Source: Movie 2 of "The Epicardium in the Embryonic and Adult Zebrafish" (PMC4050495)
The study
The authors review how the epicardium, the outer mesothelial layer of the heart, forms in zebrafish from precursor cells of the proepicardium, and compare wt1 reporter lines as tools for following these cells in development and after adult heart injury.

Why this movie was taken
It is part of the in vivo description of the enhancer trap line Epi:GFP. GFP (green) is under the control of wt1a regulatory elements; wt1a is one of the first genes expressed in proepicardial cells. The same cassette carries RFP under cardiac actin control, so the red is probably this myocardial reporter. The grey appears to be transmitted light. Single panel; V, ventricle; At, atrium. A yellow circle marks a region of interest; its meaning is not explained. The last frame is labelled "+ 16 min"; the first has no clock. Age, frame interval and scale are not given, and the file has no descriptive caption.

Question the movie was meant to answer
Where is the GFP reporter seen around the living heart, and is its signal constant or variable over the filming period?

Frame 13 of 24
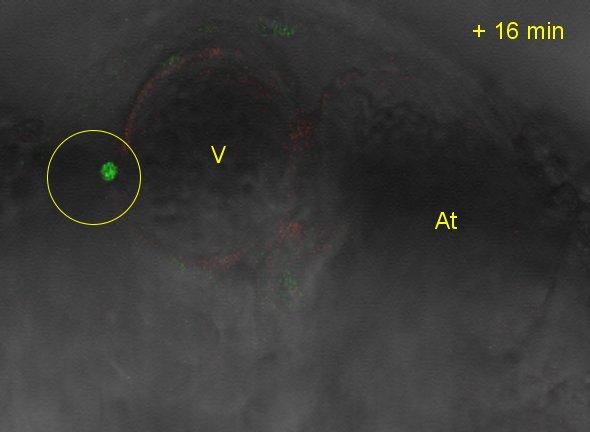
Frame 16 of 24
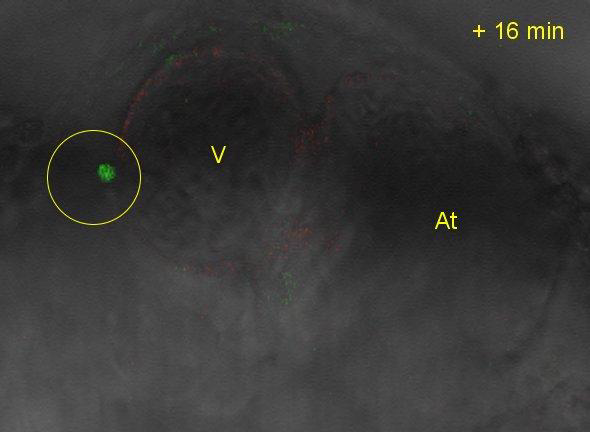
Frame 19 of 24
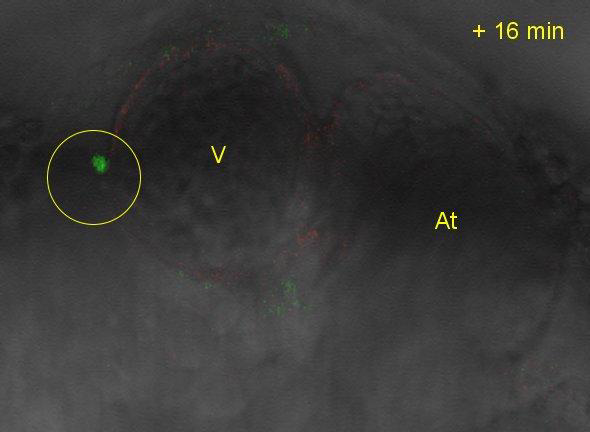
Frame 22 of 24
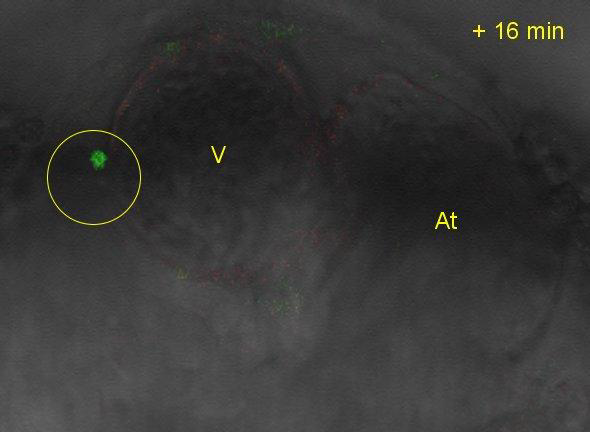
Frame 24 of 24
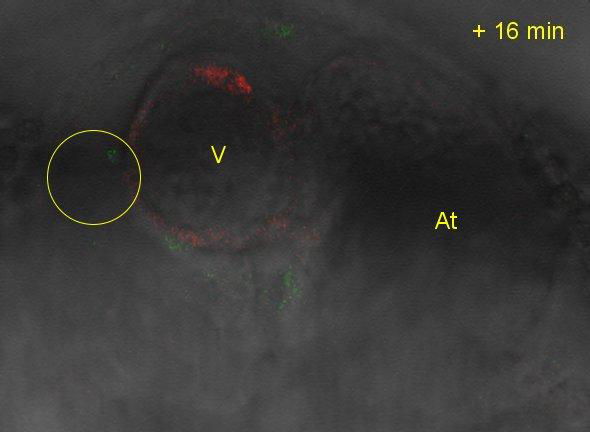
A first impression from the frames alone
The cell keeps a roughly constant gap to a moving wall, as if held without visible contact. Seen in the frames: in 13, 16, 19 and 22 the cell moves outward as the wall does, and in 24 both lie farther in. A narrow dark gap remains each time. The cell leaves the plane in the flattened and smallest rounded poses and returns within about a cell width. Established knowledge: zebrafish proepicardial cells can be released into the pericardial cavity, where heartbeat-driven fluid moves them. Inference: a freely floating cell would need a very repeatable flow path to return so exactly. A fine process, matrix strand or contact outside the plane could instead tether it before attachment. The frames cannot separate these.

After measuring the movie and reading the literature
Round cell beside fish heart follows its wall
In one zebrafish heart, one bright round cell shifts in step with the ventricle wall in the four frames where it is clearly seen, as a newly attached epicardial cell might, but neither contact, a constant gap nor a hidden tether can be shown.

The decisive tests for a tether, such as a membrane label, volume imaging, tracer beads or a stopped heart, cannot be run on this film. What can be measured concerns one cell in one embryo, bright in four of twelve frames after the break.

That cell does move with the heart wall. From frame 13 to 16, 19 and 22 it shifts outward by 3.1, 8.8 and 10.4 pixels; the visible RFP wall shifts by 3.4, 8.9 and 12.4. Changing threshold and rows alters the wall values by about 4 pixels but never the direction. Transmitted light gives outward shifts of 6, 11 and 11, and matches the cell's vertical steps from 16 onward, though not from 13 to 16. Static tissue moves by at most 0.2 pixel. The drift between these similar poses probably reflects slow slippage of camera against heartbeat; this is inferred.

The constant gap is not established. At the cell's level RFP nearly vanishes in these frames, and fits to the visible wall allow contact in all four. Frame 24 goes the other way: a dim spot lies 17.5 pixels from the fitted wall, with contact outside the interval, although it may be only a slice of the cell. One comparison patch, attached to the ventricle by eye, lies 8.0-13.6 pixels from the nearest RFP, or 10.9-16.3 measured vertically, and is also bright in one pose of three. Offset and rhythmic disappearance therefore do not by themselves mean lack of contact.

I favour a rounded proepicardial cell touching the ventricle, partly out of plane, at about 60%. The authors cite this movie for cells switching on GFP after adhesion, and spherical cells are known to flatten at the myocardium (PMC4048602). Against this, no contact is visible, frame 24 shows separation, and in frame 14 the wall occupies the cell's earlier position while the cell is gone. An unattached cell pushed along a repeatable path remains possible at about 28%, since advection precedes attachment. A thin stalk is reported for cells leaving the pericardium (PMC6633599), but to another tissue.

A caution about the film's purpose: pose-matched early frames lack green at the site, but a cell arriving already green, or a change of focus, would look the same as activation in place.

All four figures were opened; none plots the motion or the gap. The other movie cannot test it. Co-motion is confirmed for this one cell, the fixed gap is unproven, and the tether is unsupported. Little is left beyond what the source says.

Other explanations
(1) Unattached cell in pericardial fluid pushed along a phase-locked path. For: round shape, frame 24 gap, frame 14 absence; floating and advected cells are documented. Against: returns within a diameter in 4 of 4 bright frames; the authors call it adherent. Not excluded. About 28%.
(2) Tether by a process or matrix without direct contact. For: an actin-rich stalk is reported before PE release, but to dorsal pericardium, not ventricle. Against: none visible, and a constant gap is not established. About 7%.
(3) Cell on the pericardial lining, moved by the ventricle. Distant static tissue moves at most 0.2 px, but local lining was not measured. About 5%.
(4) Stage drift or repeated frames causing the co-motion: excluded.

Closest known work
Nearest: PMC4050495 (opened), the same movie, described as showing adherent cells. Left over: the frame-by-frame co-motion measurement of one cell, which adds no new biology.
PMC4048602 (passages opened): zebrafish PE cells reach the heart by bridge and as floating aggregates, and spherical cells flatten at the myocardium; no fixed cell-to-wall gap in those passages.
PMC6633599 (passages opened): thin actin-rich stalk between PE cells and dorsal pericardium before release; a different anchor tissue.
PMC6463056 (passages opened, review): release, advection, adhesion and direct-contact transfer.
PMC7754311 (passages opened): PE cells advected until they attach; no tether found.
Peralta 2013 did not come up in the searches and was not read.

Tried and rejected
Repeated frames and stage drift: excluded. Circle fit for the gap: degenerate in 19 and 22, too wide in 13 and 16. PCA phase order: separates poses, not a reliable full order, so phase slip is inferred from wall positions. Pose-matched early frames 1, 4, 7, 10 resemble 19/22 (correlation 0.54-0.65) and lack green at the site (0.04 against 71.8); focus change or arrival is not excluded. A GFP-negative cell in transmitted light could not be judged, because of the drawn circle and compression. Threshold and row choices change wall shifts by 4 px or so without reversing them.

